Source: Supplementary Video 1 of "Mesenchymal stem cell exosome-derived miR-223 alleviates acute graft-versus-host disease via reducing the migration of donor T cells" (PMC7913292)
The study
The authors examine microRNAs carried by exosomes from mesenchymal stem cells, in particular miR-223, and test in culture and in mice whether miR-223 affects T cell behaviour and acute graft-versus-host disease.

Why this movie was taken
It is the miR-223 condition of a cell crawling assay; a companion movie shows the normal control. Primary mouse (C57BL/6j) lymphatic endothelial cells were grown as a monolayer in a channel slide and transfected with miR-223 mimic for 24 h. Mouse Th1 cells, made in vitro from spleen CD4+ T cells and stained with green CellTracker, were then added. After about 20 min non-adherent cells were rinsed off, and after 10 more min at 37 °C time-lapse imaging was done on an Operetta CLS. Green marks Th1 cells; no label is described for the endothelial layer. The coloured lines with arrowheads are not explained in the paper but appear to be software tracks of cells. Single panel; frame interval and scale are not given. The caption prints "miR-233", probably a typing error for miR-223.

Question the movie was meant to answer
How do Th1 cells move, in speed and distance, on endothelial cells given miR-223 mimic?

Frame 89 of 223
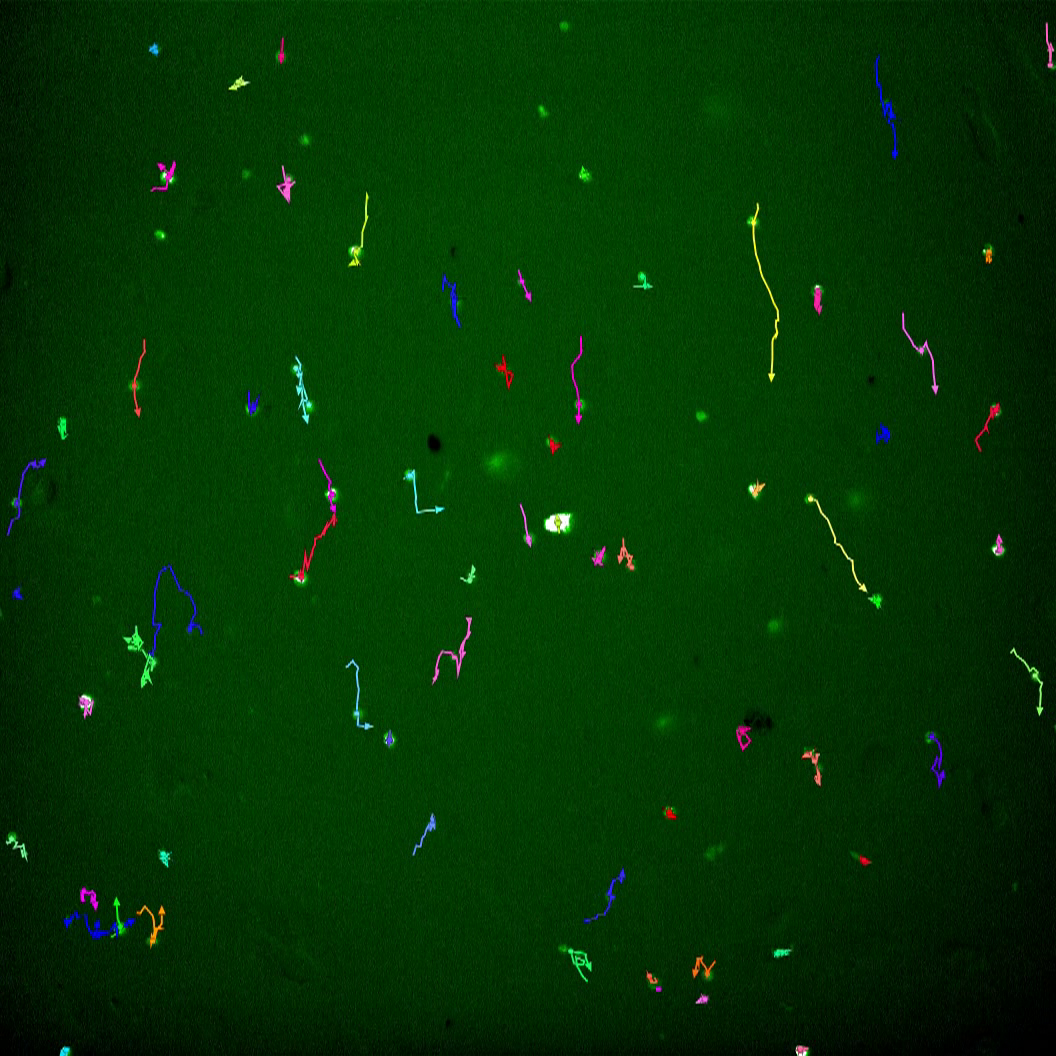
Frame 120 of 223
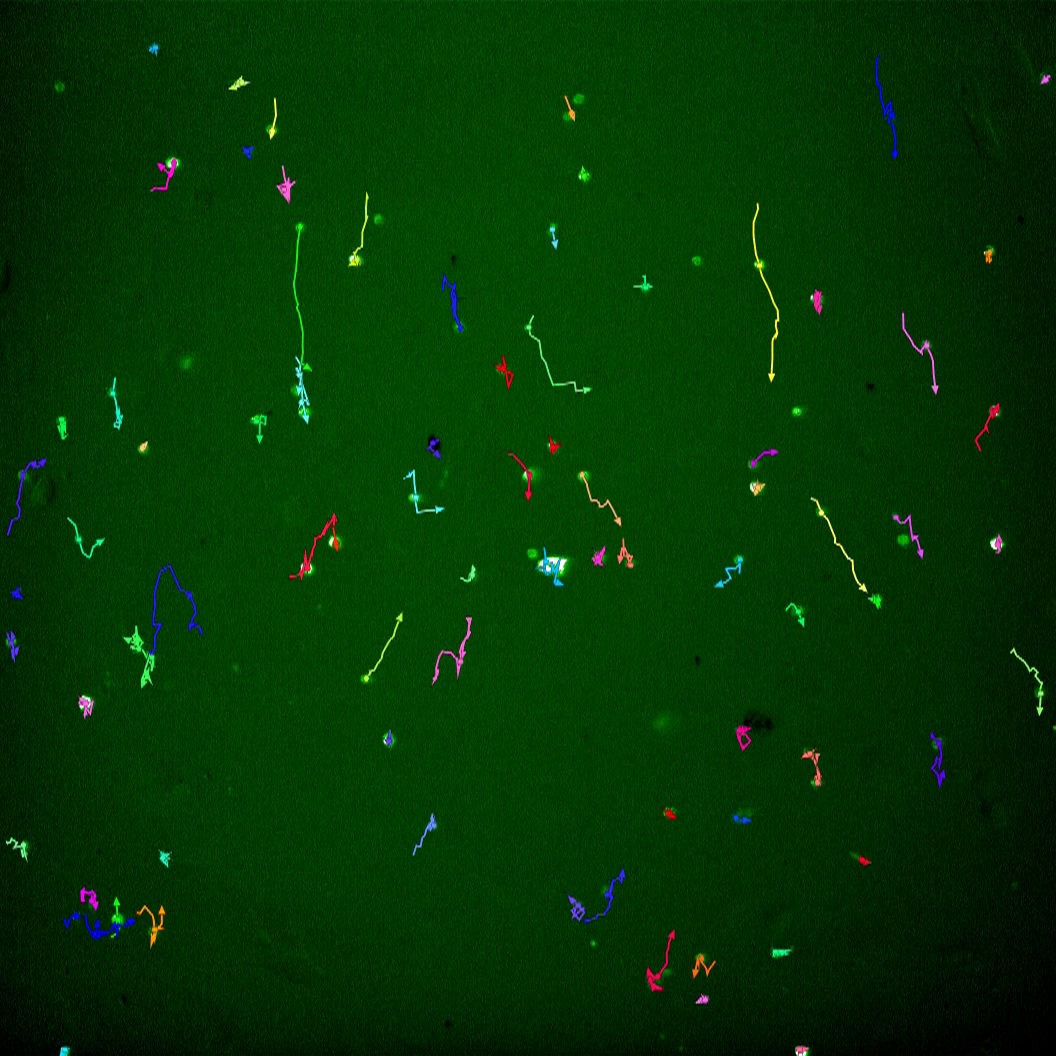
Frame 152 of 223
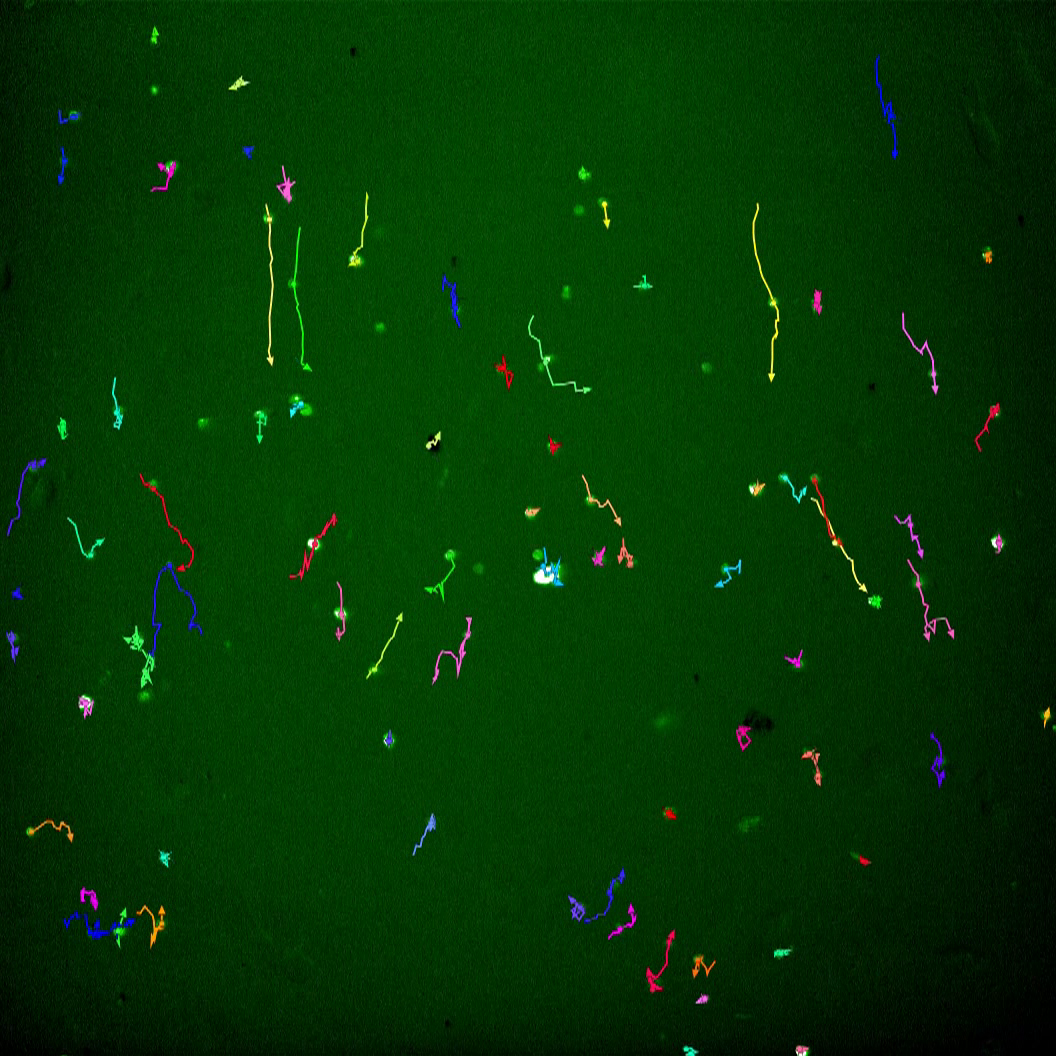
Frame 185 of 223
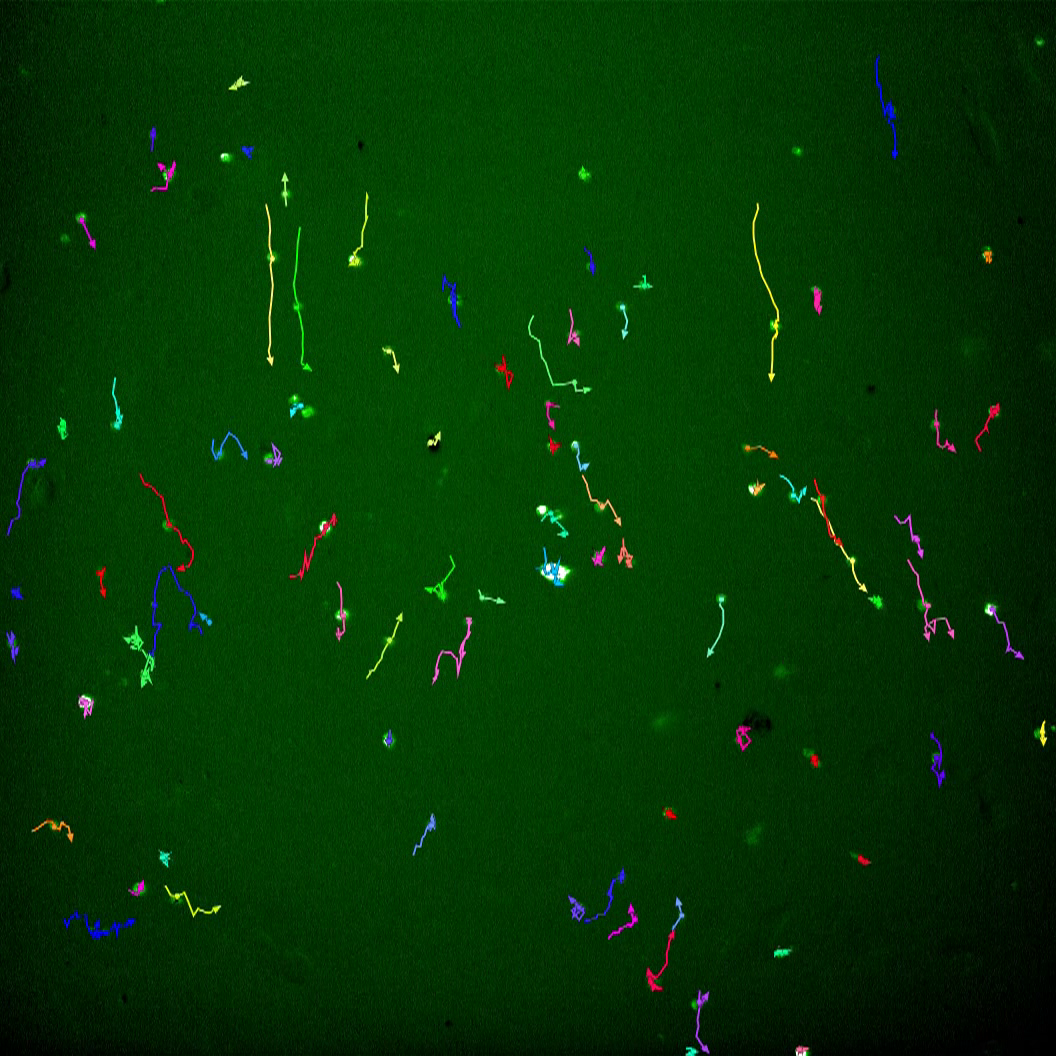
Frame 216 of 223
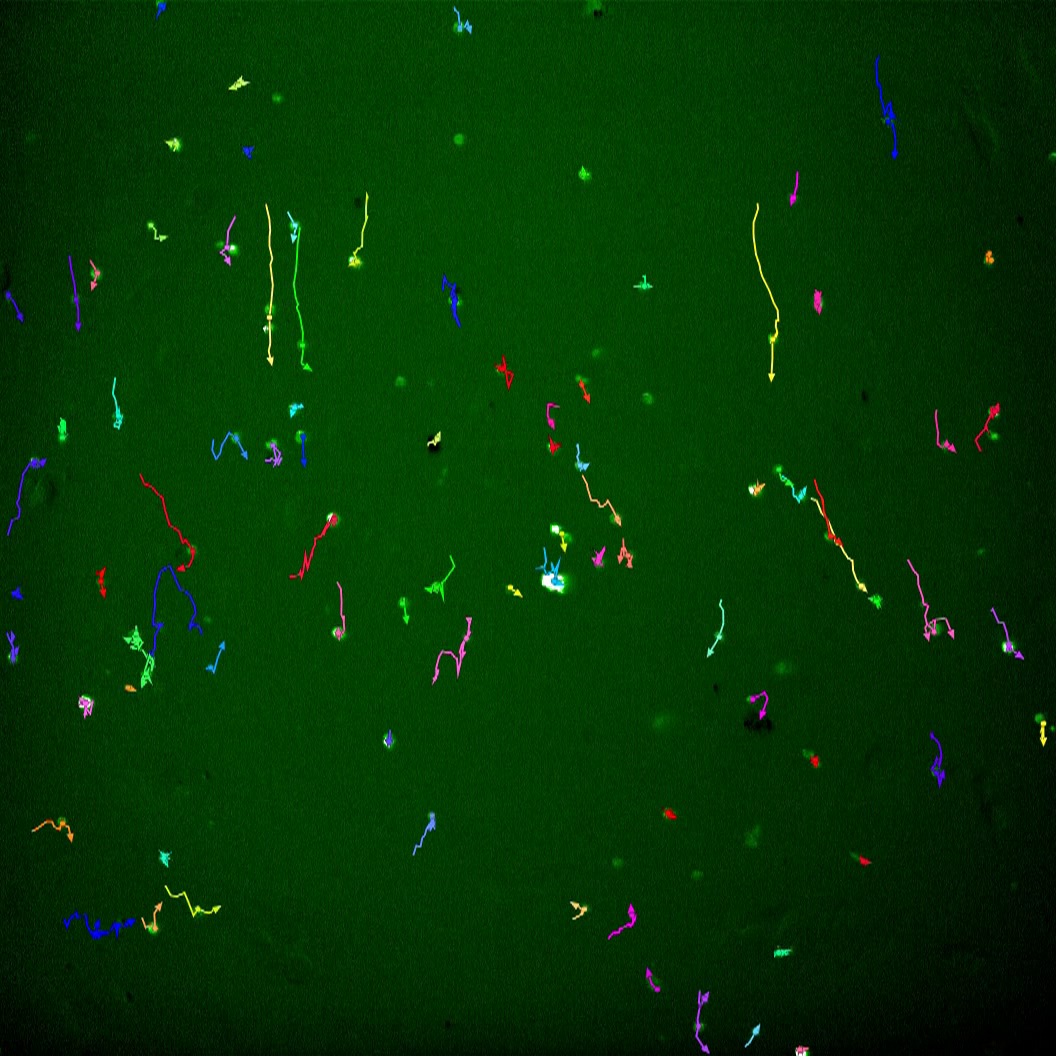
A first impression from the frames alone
A small dark, non-fluorescent body drifts in the common direction at about the pace of the sliding Th1 cells. Seen: a small dark spot enters from the upstream side and advances in the common direction through 216. Its step of roughly 1-2% of field width per new image is similar to that of the labelled cells on the nearby straight tracks. Inference: if it is debris, a bubble or a dead unlabelled cell, it is an internal passive tracer. The long straight tracks would then be largely carriage, not crawling. This gives a way to subtract drift within this film, which the notes said was needed. It could instead be on the surface or be a live unlabelled cell.

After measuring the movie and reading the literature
Unlabelled dark speck slides with loose cells
One small unlabelled dark speck really does slide down the field in the same direction as the fastest T cells, which hints at weak leftover flow in the channel, but its steps do not match those of its neighbours, so this one speck cannot be used to subtract drift from the crawling cells.

Th1 cells in this assay crawl on lymphatic endothelium in a narrow channel. If liquid still flows after rinsing, some apparent crawling could be carriage. The first reader proposed a drifting dark speck as an internal tracer. Flow itself and the speck's identity could not be tested here, and the one test of shared motion came out negative.

The speck is real. The film holds 27 distinct images. One compact dark object is measured whole in 11 of them, from about frame 137 to the end, with steady size. It goes 190 px almost straight down, 19.0 px per image on average. Fixed marks stay within about 1 px per image, so the stage did not drift.

Its pace resembles the straight tracks only loosely. Those two cells average 14.9 px per image over their lives, but 8.9 and 11.2 in the same images. The speck's steps range from 9 to 36 px without correlation to the fast downward cells (r = -0.12, 10 intervals). Cells stuck to a surface need not follow fluid step by step, so this limits its use as a tracer but does not exclude flow.

One body in the control behaves similarly, 13.1 px per image with a near-stop over 3 intervals. Most lasting dark marks are fixed: 7 in main, 35 in control. Another main-film dark body moves in bursts.

Direction favours a shared push on the fastest objects: tracks above 9 px per image go down in 8 of 8 and 10 of 10 cases, or 15 of 17 and 11 of 11 with shorter tracks. Against a uniform push, 10 of 42 mobile main cells and 3 of 45 control cells go up, one riser was followed by eye, and a cell just ahead of the speck stays put. One drift value must not be subtracted from adherent cells.

My reading, inferred at about 60%, is debris or a dead cell sliding under slight residual flow, with some fast straight cells loosely held and carried likewise. A live unlabelled cell or a suspended particle remains possible.

The passages I read and Fig. 4 mention no flow, dark bodies or drift correction; Fig. 4E-F plot only scalar speed and distance. The general issue is known: passive particles for drift (PMC4334969) and separating flow-displaced from crawling T cells (PMC11999694). What remains is a caveat about two films. Beads or fixed labelled cells in the same channel, with raw images, would settle it.

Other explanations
1) Live unlabelled cell, about 20%. For: variable steps; one other dark body in the control moves slowly and diagonally, like the crawling cells (mean 2.0, 2.0 px per image, straightness 0.67). Against: this speck keeps its shape, is straight (0.98) and about twice as fast as the two nearest tracked movers. 2) Particle suspended in fluid, a true tracer, about 12%. For: axial path, never stops, direction of the two round green objects. Against: stays fairly sharp; fourfold speed changes not shared by neighbours; the control body nearly stops for 3 intervals. But neighbours stuck to the surface need not follow the fluid, so the lack of synchrony does not exclude it. 3) Active directional crawling with no flow, about 5%: would need the speck to be alive too. 4) Stage drift, codec, overlay or unrelated spots, about 3%: against, fixed marks and continuity in 11 images.

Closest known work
Nearest: PMC4334969 (passages opened): drift, including fluid flow, inflates T cell motility; advises averaging several passive autofluorescent particles. Same idea as the first reader's; differs in being tissue imaging, with several particles. PMC11999694 (passages opened): UFMTrack separates T cells displaced by flow from crawling ones on endothelium; pump-driven flow, phase contrast. PMC6527389 (passages opened): CD4 T cells crawl upstream on ICAM-1, downstream on VCAM-1 at 100/s; flow imposed. PMC5684205 (opening only): hydrostatic pressure drives slow pumpless flow. Left as new: only that these two particular films may contain unreported flow.

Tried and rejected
Stage drift: none. Shared pulses among downward cells: mean pairwise r about 0.10 main, 0.09 control, a weak common signal at most. Speck versus fast cells: no correlation. Control body versus 5 downward cells: r = -0.49, 0.63, 0.03, 0.09, 0.12, with some occluded positions. Blurred-blob correlogram: uninformative. Blur by speed class: not relied on, overlay contaminates. Upward movers 10/42 vs 3/45, Fisher p = 0.035: post hoc, one field each, not claimed. Corrections on re-check: apparent control pauses at frames 128-136 and 178-186 may partly be repeated images and are dropped; only the images 17-20 near-stop is kept. The second main dark body moved 9 and 13 px, then 5 px in three intervals, then about 18 px, not 22 px in one step. Of 3 automatic fixed tracks near the speck, only (354,260) is kept as a cell; (239,82) is an overlay arrowhead and (304,368) lies on overlay line ends.

